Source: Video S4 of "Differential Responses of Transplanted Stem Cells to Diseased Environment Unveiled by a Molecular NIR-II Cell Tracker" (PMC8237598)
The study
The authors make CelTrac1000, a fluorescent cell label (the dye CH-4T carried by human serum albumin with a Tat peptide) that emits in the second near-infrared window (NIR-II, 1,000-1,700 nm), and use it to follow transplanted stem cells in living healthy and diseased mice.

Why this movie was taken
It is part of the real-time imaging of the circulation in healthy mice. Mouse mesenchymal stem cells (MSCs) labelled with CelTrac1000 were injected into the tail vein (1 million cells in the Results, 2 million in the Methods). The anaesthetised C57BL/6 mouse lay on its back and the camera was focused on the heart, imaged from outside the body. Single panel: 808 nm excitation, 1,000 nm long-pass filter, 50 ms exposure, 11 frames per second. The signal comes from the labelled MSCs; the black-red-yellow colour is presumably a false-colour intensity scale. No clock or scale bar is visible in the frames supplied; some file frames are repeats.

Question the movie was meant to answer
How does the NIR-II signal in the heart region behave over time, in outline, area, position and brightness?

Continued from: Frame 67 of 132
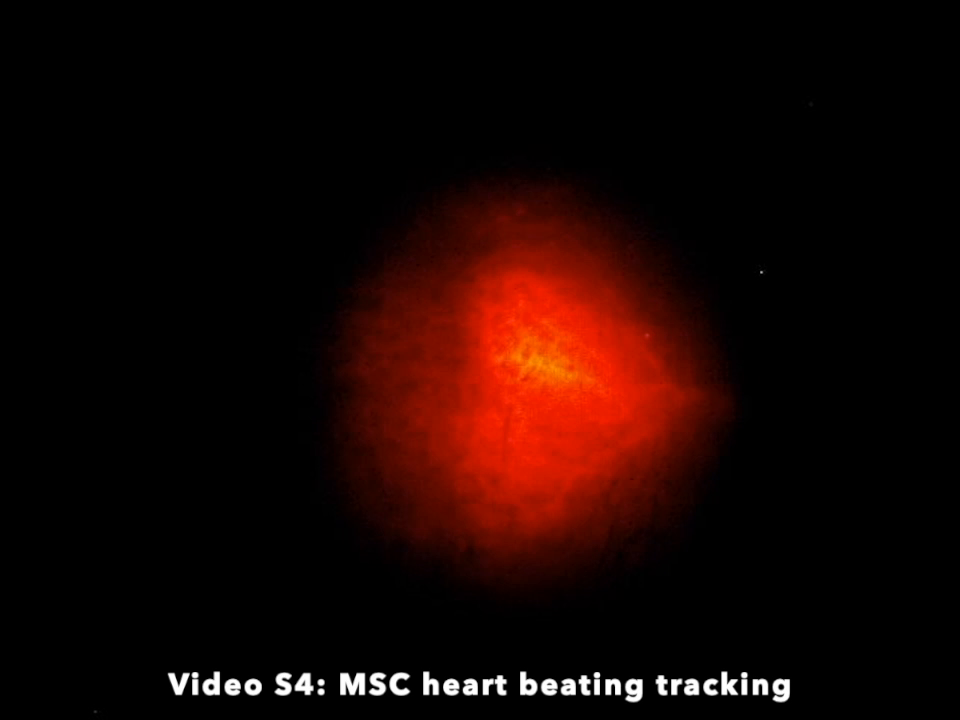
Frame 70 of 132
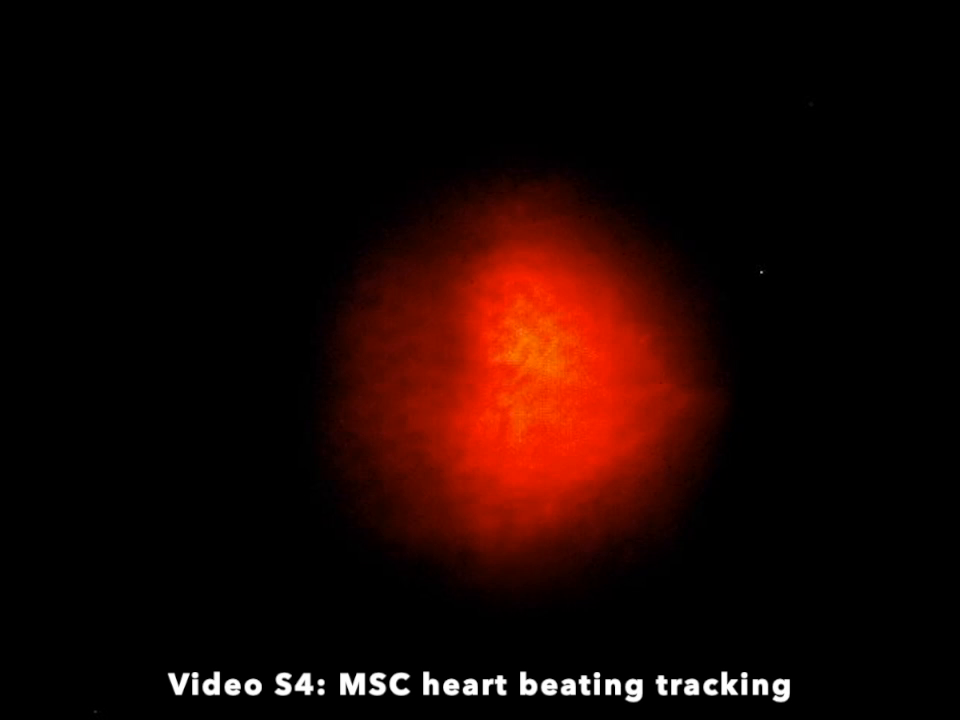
The chest begins its third excursion when predicted, so the movement is regular as well as repeated. The labelled MSC pool is still at rest in frame 68; by frame 70 its compact oblique core has become the same two-part band alongside the dark surface line, with a dimmer peak but a larger bright area. The wedge's narrow end blunts and draws back. The flank spot smears and fine surface texture softens, so the skin probably moves or lifts out of focus along with the deeper tissue.

Onsets are again about 24 file frames apart. Such even spacing fits breaths paced by the brainstem's respiratory rhythm, each inspiration probably displacing the heart and lungs the same way. It could also come from a looped clip, or from a heartbeat aliased by slow sampling, though the skin movement favours breathing. Recurrence of the same pattern again points to movement of existing label, with no need for new cells.

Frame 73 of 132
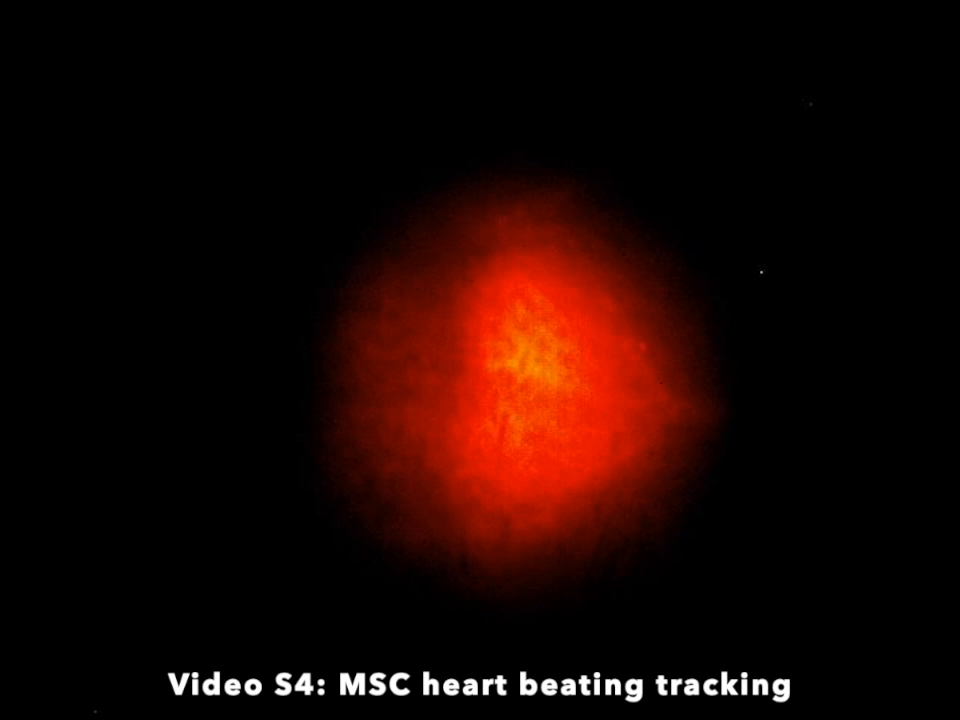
The chest reaches the height of its third excursion, and the labelled MSC pool is still fully expanded. It holds the shape of frame 70 through frame 72; by frame 73 the main core has a brighter peak, while the second part beside the dark surface line persists. The bright area and total displayed signal are now at least as large as at any earlier moment, and the wedge's narrow end is drawn back slightly farther. The surface line shifts farther from rest, and the flank spot reappears as a soft spot displaced inward, so the skin is still being carried outward as the deeper tissue moves.

At the same stage of the first two excursions, frames 25 and 49, the band had already merged into one broad core. Here the picture lies between that form and the earlier two-part band, so this breath was probably caught at a slightly earlier moment, near peak inspiration. That difference makes a simple looped clip less likely. The brighter peak probably reflects label gathering or changing depth, since the neighbouring part of the pool persists and no new cells are needed. A heartbeat may be adding to the shape.

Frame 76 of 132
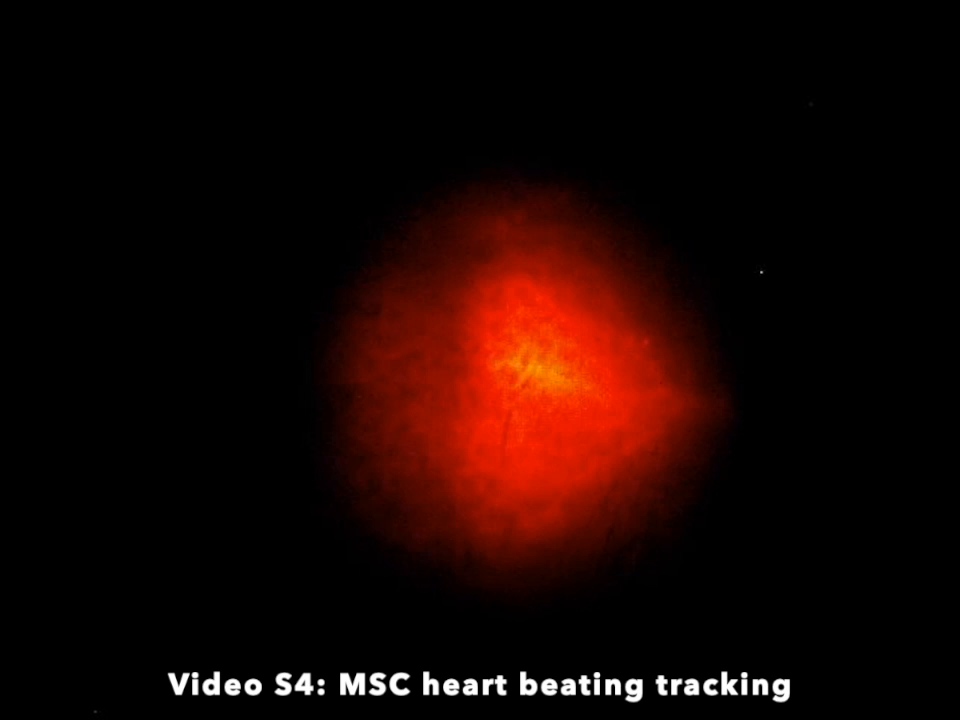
The chest now makes the main recoil of its third breath, and the labelled MSC pool returns almost to its resting form. It is unchanged through frame 75; by frame 76 the second part beside the dark surface line has faded and the opposite end of the core has dimmed, leaving a compact oblique band. The wedge draws in on the side farthest from the line, while its narrow end tapers and reaches farther out again. The flank spot and surface line start back but are still more than halfway out, so the skin lags behind the pool as it did in the first two recoils.

The pool was still fully expanded at frame 73, yet by frame 76 it resembles the same stage of the first two excursions. The breath was therefore probably sampled at a slightly different moment, rather than being longer. Passive expiration, with lung and chest wall springing back around the heart, fits this. The label has probably regathered or moved deeper, with no need for cells to leave; a superimposed heartbeat cannot be excluded.

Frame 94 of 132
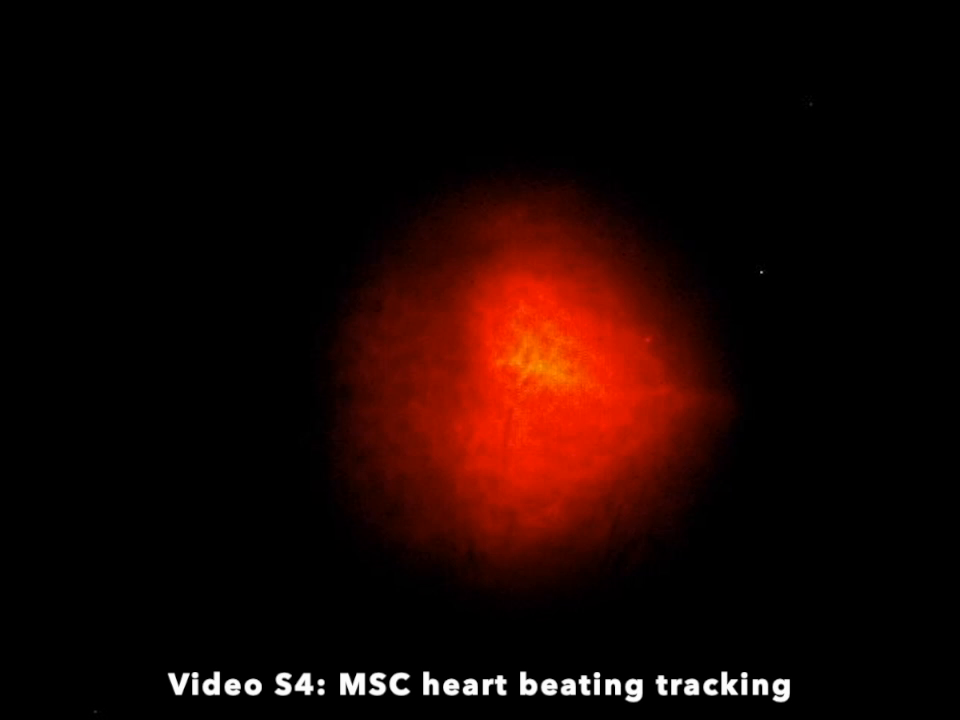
The chest settles from its third breath, pauses, and then probably begins a fourth at the end of the interval. The flank spot and surface line make a last small shift by about frame 82 and then hold, but they stop roughly two-fifths of a breath's movement short of where they lay in the first two pauses. The chest wall therefore rests in a slightly different position this time, perhaps because this expiration emptied the lungs less fully, or because the skin slid or the posture eased. The labelled MSC pool itself regains its oblique core and tapered wedge and keeps them through frame 93, dimming very slightly.

By frame 94 the core is broader and softer, faint brightness appears beside the dark surface line, and the line itself is less distinct, while the flank spot has hardly moved. The change comes when a 24-frame cycle predicts, but it is much weaker than the stretched, two-part band seen at the first three onsets. Early inspiration may have been caught before most of the displacement. If the breathing cycle is slightly longer than eight exposures, each breath is sampled a little earlier in its course, which would also fit the still-expanded pool at frame 73 and argues against a looped clip. A heartbeat could produce a similar small change.

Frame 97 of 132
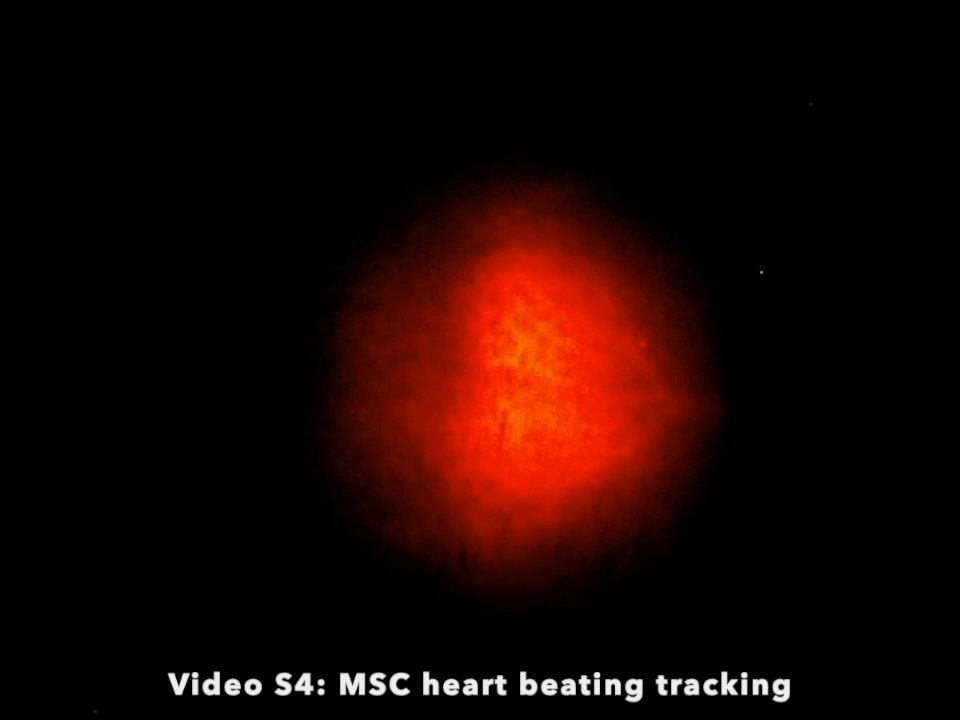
The chest now makes the full fourth excursion, so the weak change at frame 94 was probably the start of an inspiration. The labelled MSC pool stays in that early state through frame 96; by frame 97 its oblique core has opened into the familiar two-part band alongside the dark surface line, with a dimmer peak and a larger bright area. The wedge's narrow end blunts and draws back. The flank spot and surface line shift slightly together, away from that narrow end, and the spot blurs, so the skin moves with the deeper tissue.

Earlier onsets appeared in one step, but this one takes two, roughly a tenth of a second apart if exposures are repeated threefold. That fits a breathing cycle slightly longer than eight exposures, and a real recording rather than a loop. Inspiration probably shifts the same label sideways or toward the surface, without new cells. A heartbeat may still shape part of the change.

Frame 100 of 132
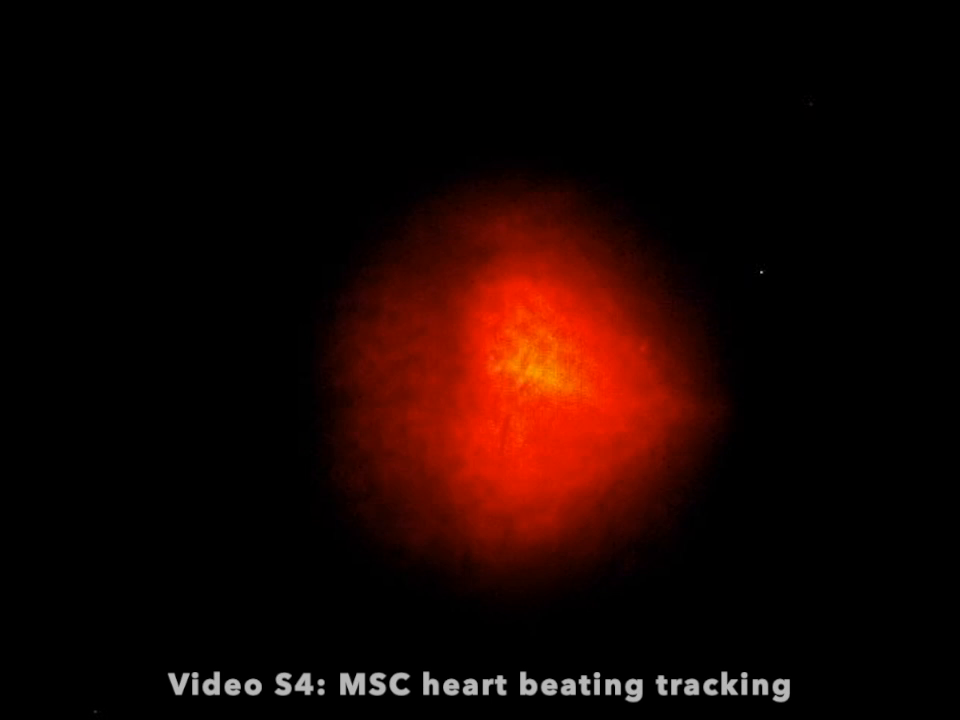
The labelled MSC pool regathers from its fourth excursion while the skin is still moving outward. The stretched state holds through frame 99. By frame 100 the two-part band has become one oblique core, a little broader than at rest and with a brighter peak, while the part beside the dark surface line has faded to a faint remnant. The wedge end farthest from that line draws in and its narrow end tapers again. The surface line and flank spot, however, shift farther toward the side of the chest away from the spot, to about their greatest distance from rest, and the spot looks smeared, so the skin is moving.

This repeats the order of the first two breaths, in which the pool turns back before the skin does. It resembles them more than the third, supporting the idea that successive breaths are sampled at drifting phases. The four full excursions span 75 file frames, about 8.3 exposures per cycle, or roughly 80 breaths per minute. Early expiration, with the lung starting to empty beneath a chest wall that lags, probably returns the same label toward its resting position or depth; a superimposed heartbeat still cannot be separated.

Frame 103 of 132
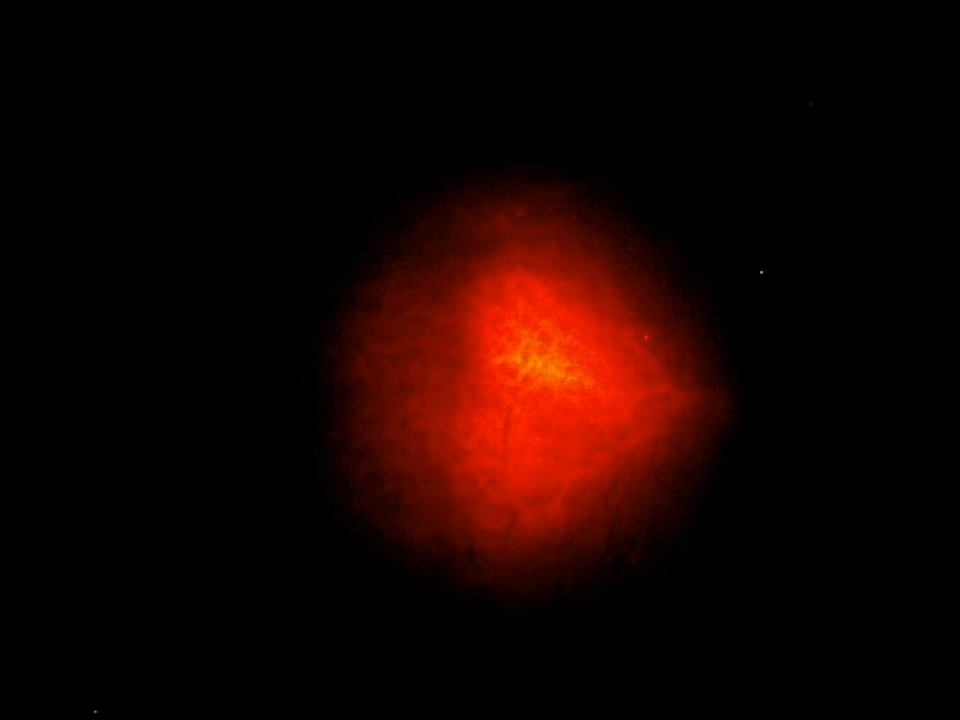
The skin springs back in a single step, and the chest comes almost to rest after its fourth breath. The labelled MSC pool is unchanged through frame 102; by frame 103 its core has thinned to an oblique band, dimming on the side farthest from the dark surface line, and the faint remnant beside that line has gone. The surface line and flank spot shift together toward the dimming side, nearly all the way home, and the brightest ridge of the core moves the same way by a somewhat smaller amount. They pass the offset place held in the last pause and return to about where they lay in the first two, so that offset was temporary.

At this stage of the first two breaths the skin was only halfway back, so this one was probably sampled later in its expiration. The smeared spot is now a sharp point and fine skin texture reappears, so the skin has probably slowed or returned to focus, although compression may add to the clarity. The label has probably moved deeper or regathered, with no need for cells to leave. If breathing keeps its rhythm, a pause should follow, with the next inspiration near frames 119–122. A heartbeat still cannot be singled out.

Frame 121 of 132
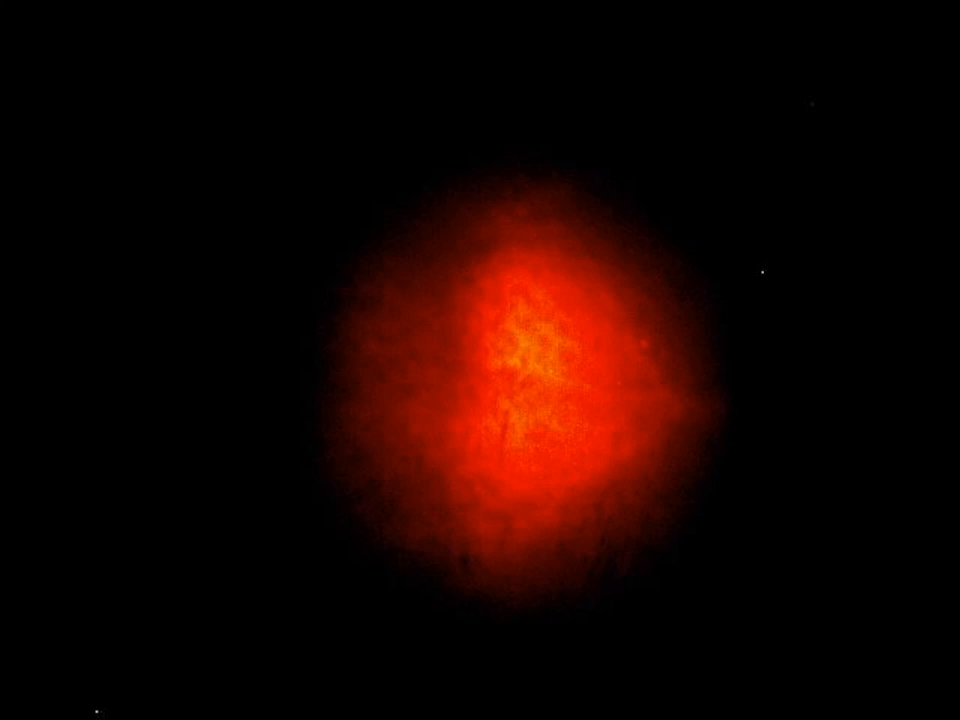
The chest finishes settling, pauses, and then makes its fifth excursion within the predicted window. The labelled MSC pool keeps its oblique core and tapered wedge through frame 117, with only a tiny last shift of the flank spot. At frame 118 the core is clearly broader, the wedge widens on the side farthest from the dark surface line, the line itself fades and the displayed signal of the whole field rises by about 5%, while the flank spot stays put. By frame 121 the pool is again the two-part band beside that line, its peak dimmer and its bright area larger, and the wedge's narrow end blunts. The flank spot now blurs and shifts inward.

The change at 118 is larger than the one at frame 94 and well above the variation seen in the pause, so inspiration was probably again caught as it began, with the deep tissue moving before the skin. Five full onsets now span 99 file frames, about 25 per cycle, which keeps the estimate near 80 per minute. The pool still returns to much the same form during each pause, so the cells are probably carried by breathing tissue, with little net gain or loss. The heartbeat remains unresolved.

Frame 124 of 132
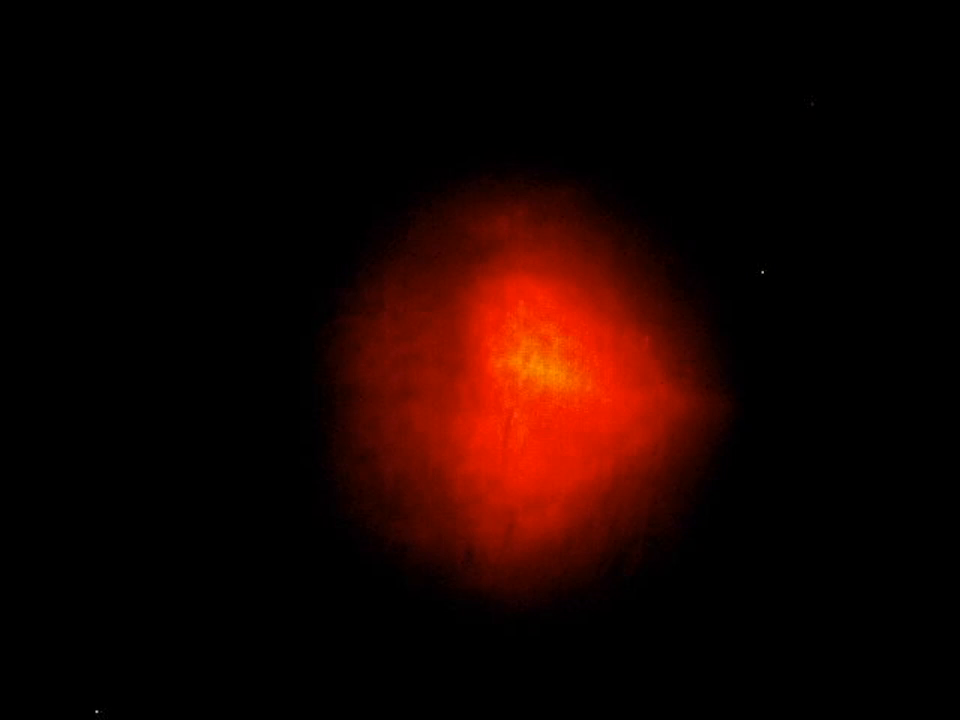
The chest recoils from its fifth excursion, and the labelled MSC pool regathers as after earlier breaths. The two-part band holds through frame 123; by frame 124 it is an oblique core, still slightly broader than at rest but with a brighter peak, leaving only a faint remnant beside the dark surface line. The wedge end farthest from that line draws in and its narrow end tapers again. The surface line and flank spot are already on their way back, and the spot is smeared, so the skin is still moving. At this step of the first, second and fourth breaths the skin was still going outward, so this breath was probably sampled a little later in its course.

In every cycle the bright area stays enlarged for about two exposures, or three with a partial onset, which is roughly 0.2–0.3 seconds of a 0.75-second cycle. That fits the snatched breaths of about 0.2 seconds, followed by a longer pause, reported for mice under isoflurane (PMC6154312). The same label probably changes position or depth, with no need for cells to arrive or leave. At this sampling rate a heartbeat could still contribute unseen.

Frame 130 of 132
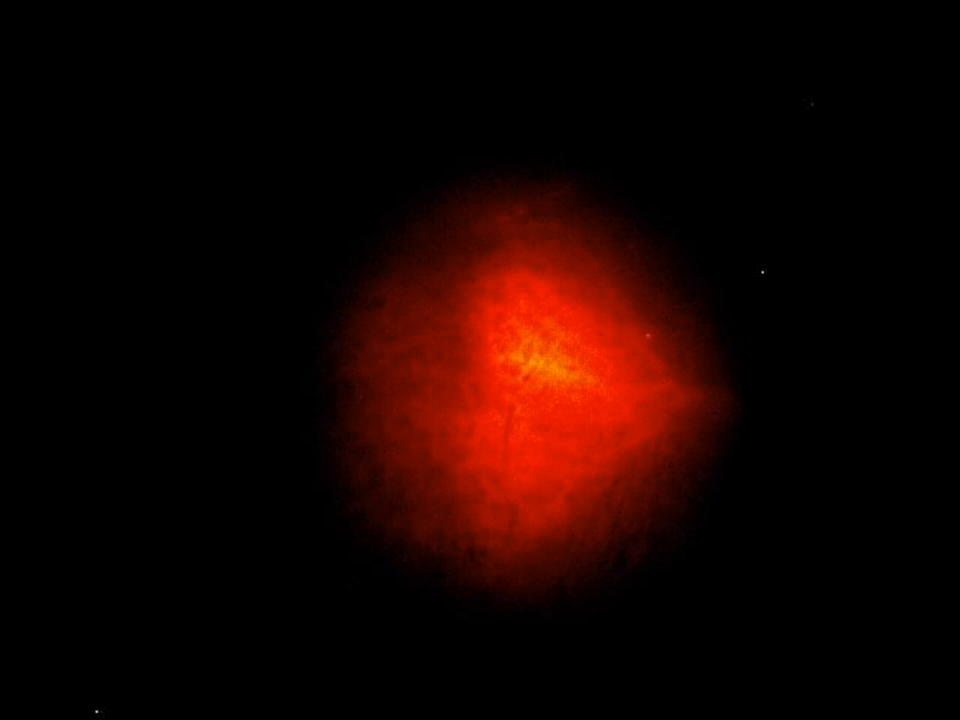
The chest completes the late stage of its fifth recoil. The labelled MSC pool is unchanged through frame 126; by frame 127 its core has thinned to an oblique band, dimming on the side farthest from the dark surface line, and the wedge tapers again. The surface line and flank spot shift slightly toward that side and the core moves with them, as after the fourth breath, and the smeared spot becomes a sharp point as the skin slows. Only a tiny further shift of the spot follows by frame 130, probably the start of end-expiratory settling.

Five similar cycles thus show existing label carried out and back, with little net gain or loss. Although the movie is labelled as heart beating, the rhythm and skin movement point mainly to breathing. A heartbeat would have to run near 9.7 per second to alias to this rate. That lies near the top of the 400–600 beats per minute reported under isoflurane (PMC6154312), so rate alone does not exclude it. But a 50 ms exposure would then average half of each beat and spread any change over several successive exposures, whereas the pool opens from full rest within one or two. The heart's own contraction remains unresolved.

